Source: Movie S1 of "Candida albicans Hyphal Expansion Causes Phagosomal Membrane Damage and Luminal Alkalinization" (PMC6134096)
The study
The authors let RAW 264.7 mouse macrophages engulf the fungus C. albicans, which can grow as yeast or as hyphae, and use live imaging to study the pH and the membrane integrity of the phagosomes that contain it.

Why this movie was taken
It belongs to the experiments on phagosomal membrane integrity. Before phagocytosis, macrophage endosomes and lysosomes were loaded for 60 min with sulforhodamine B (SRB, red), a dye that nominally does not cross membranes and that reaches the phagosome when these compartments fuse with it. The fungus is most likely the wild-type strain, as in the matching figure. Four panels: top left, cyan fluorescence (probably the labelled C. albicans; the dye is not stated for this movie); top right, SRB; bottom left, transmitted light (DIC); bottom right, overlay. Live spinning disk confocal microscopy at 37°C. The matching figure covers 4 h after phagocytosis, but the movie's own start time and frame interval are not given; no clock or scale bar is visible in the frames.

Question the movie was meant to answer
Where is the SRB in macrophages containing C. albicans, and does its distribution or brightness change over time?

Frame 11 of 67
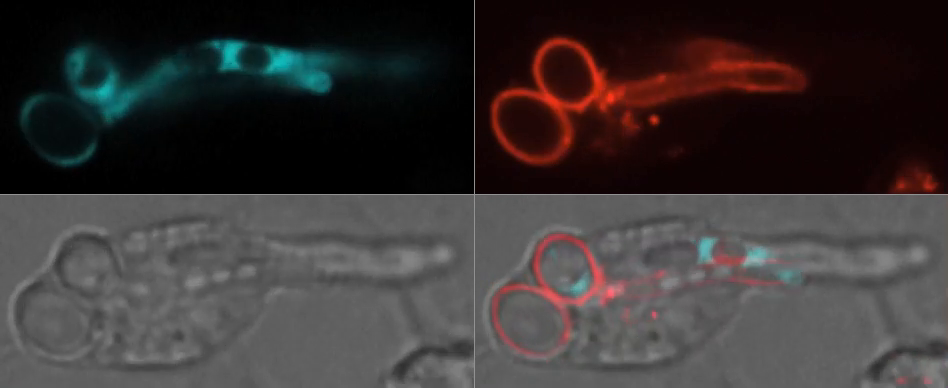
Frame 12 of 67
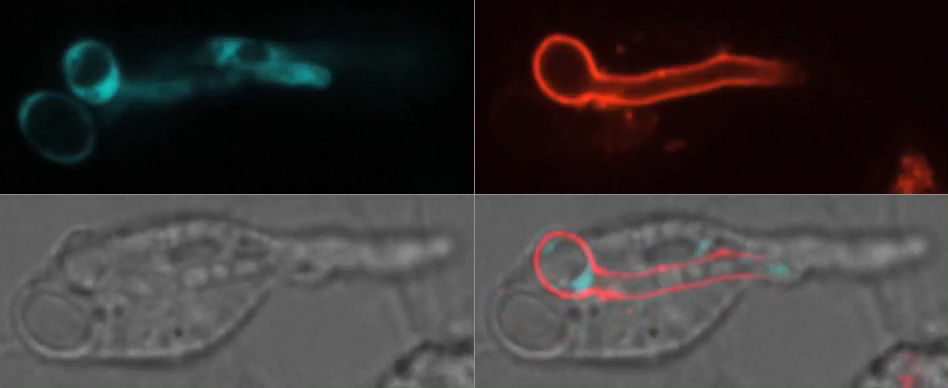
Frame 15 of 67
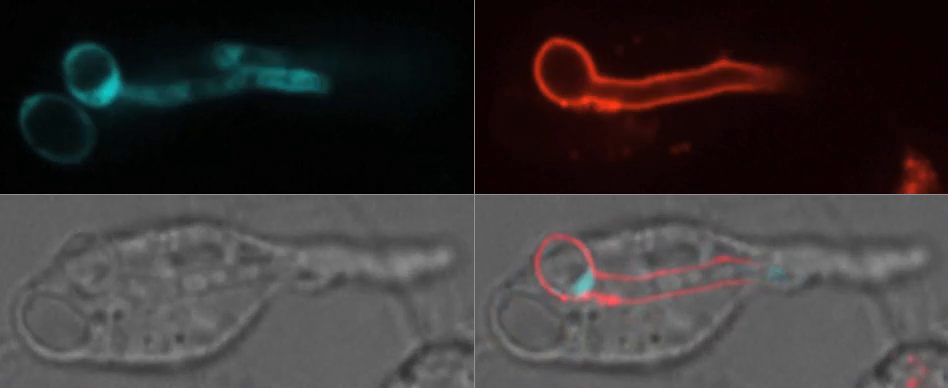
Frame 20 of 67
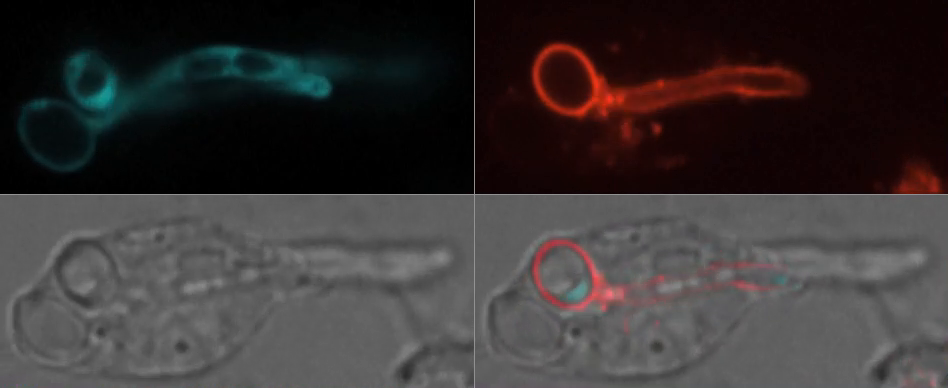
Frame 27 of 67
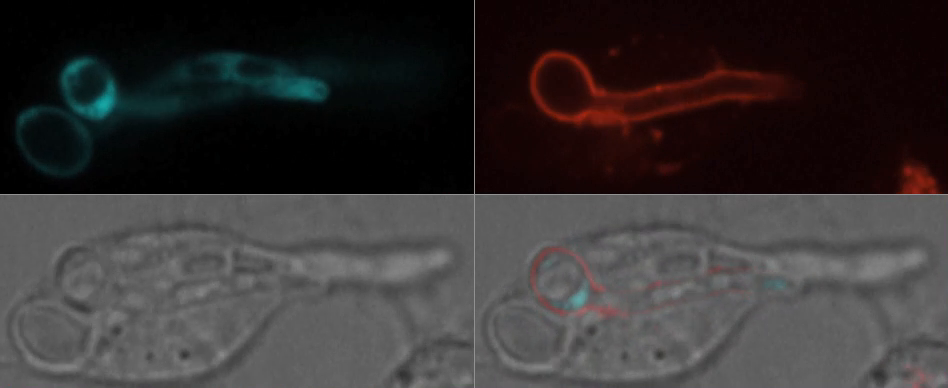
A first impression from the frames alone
The released dye is never seen: the compartment may have opened to the outside, or the macrophage may export the dye. Seen: no clear cytosolic SRB rise follows either loss. The weak glow along the process vanishes together with the larger cell's rim, and that cell sits at the macrophage's edge. The notes invoke dilution. Two alternatives deserve a test. First, the filament compartment could have opened through the plasma membrane, sending dye into the medium without damage to the cytosolic side. Second, established knowledge: macrophages can export anionic dyes from the cytosol through probenecid-sensitive transporters, and SRB is anionic. If either holds, loss of SRB alone does not prove release into the cytosol.

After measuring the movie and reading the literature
Where the lost phagosome dye goes: unresolved
In one macrophage, the first of two dye losses from fungus-filled compartments left no measurable brightening of the cell interior and the second came with a very faint, short-lived one, so this movie does not show where the dye went.

Neither proposed mechanism can be tested here: the movie has no outside tracer, cytosolic damage reporter, transport inhibitor or z-stack. It shows one macrophage with two dye losses.

The first reader claimed that the released dye is never seen. Both losses are real. Between frames 11 and 12 the larger yeast's rim falls from 150 to 33 grey levels and the glow along the process goes in the same step. Focus jumps at that moment, but the rim stays gone later. The neighbouring phagosome then empties gradually, its rim integral falling from 1407 at frame 19 to 226 at frame 40, while an adjacent macrophage keeps its dye, so bleaching is not responsible.

After the first loss no gain is measured at a matched focal plane: two of three cytosolic regions fall and one is flat. Across the focal jump one region's raw value does rise by one grey level. A rough estimate predicts 8 to 14 grey levels if the yeast head's dye stayed in the cytosol, but the cell height is assumed and lost glare could hide about 5. The shortfall is suggestive only.

After the second loss, 'never seen' is too strong. With fixed regions and background subtracted, lower cytosol rises by 2 to 3 grey levels, peaks near frames 31-37 and then falls, while the fungal lumen shows no peak. The lower region keeps this pattern when frames at the same image offset are compared; the top region does not. The raw rise is only about 1 to 1.5 grey levels, part of the subtracted rise reflects falling glare, and the decline starts with an image shift. A weak cytosolic transient is therefore likely in one region, not secure cell-wide. If real, it fits slow release into the cytosol followed by clearance, thinning or focus change.

Fast export poorly explains the first event, since the later haze took several frames to fade. Outward opening fits better: RAW-Dectin1 macrophages form unsealed phagosomes around C. albicans hyphae that lose 10 kDa dextran outward. But this compartment had held a small dye until frame 11. Ordinary rupture, with the pulse hidden by dilution and glare, remains the most likely account.

The paper scores phagosomes as SRB-positive or not and infers rupture; the passages and SRB figures examined do not trace the dye. Its other SRB movie has a clipped black level and cannot test this. The first reader's logical point stands: SRB loss alone shows loss of containment, not its direction. That is a caution about one assay, not a new mechanism.

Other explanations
1. First compartment opened or exocytosed to the medium (about 25% for the first loss; untested). For: no matched-plane cytosolic gain; head and process glow go in one step; the yeast bulges at the cell edge; unsealed hyphal phagosomes in RAW-Dectin1 cells lose 10 kDa dextran. Against: the compartment held a small dye at a steady level in frames 8-11 and was filled from frame 1; no opening visible in DIC; no tracer. The paper's low PI uptake shows few lysed macrophages and does not test this.
2. Fast export of anionic dye by the macrophage (about 15%; untested). For: the weak haze falls after frame 37. Against: it falls over several frames or more, too slow to erase a first pulse within one frame; frame interval unknown; focus or thinning could give the same fall.
3. Focus, glare or display alone produce both results (part of the best explanation). For: focal jump exactly at the first loss; background near the display floor; the top region's failure; small raw rise. Against: lower region and lumen differ.
4. Bleaching: rejected for the second loss, the adjacent macrophage does not fade in parallel.
5. Transfer to the other phagosome: not supported, 183-197 before and 194 after at the matched plane.

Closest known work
Nearest opened: PMC5897098. Unsealed hyphal phagosomes in RAW-Dectin1 cells lose 10 kDa dextran to the medium and retain 70 kDa; sealed ones retain 10 kDa. Same: a small tracer lost outward around C. albicans hyphae. Differs: partly engulfed hyphae, no sudden loss from a filled compartment. What is left as new is only the unproven contrast between two losses in one cell.
PMC6134096 (source, opened): same movie and loss; dye destination not measured in the passages read.
PMC7713255 (passages): SRB leakage as the rupture readout; macrophages survive hyphal exit. Passages do not trace the dye.
PMC10581180 (passages): phagosome repair and hyphal folding; no SRB hit.
PMC6199499 (passages): commentary, rupture model.
Probenecid-sensitive removal of cytosolic dyes by macrophages is recalled from memory; three searches did not return it, so neither it nor SRB as a substrate was checked.

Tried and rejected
- Chained DIC registration: drift estimates jumped; replaced by a bounded search on the cyan panel. Late-frame correlations are low (0.25-0.5).
- Glare models: the two fits disagree before about frame 25 (for example residual 2.0 vs 4.3 at frame 13) and need a threshold; not used for the conclusion.
- Ring subtraction alone: inflates the second-loss rise because the ring falls; raw and far-background values now given too.
- Frame-18 background step as dye in the medium: not tied to either loss.
- Movie S3 as a test: clipped black level.

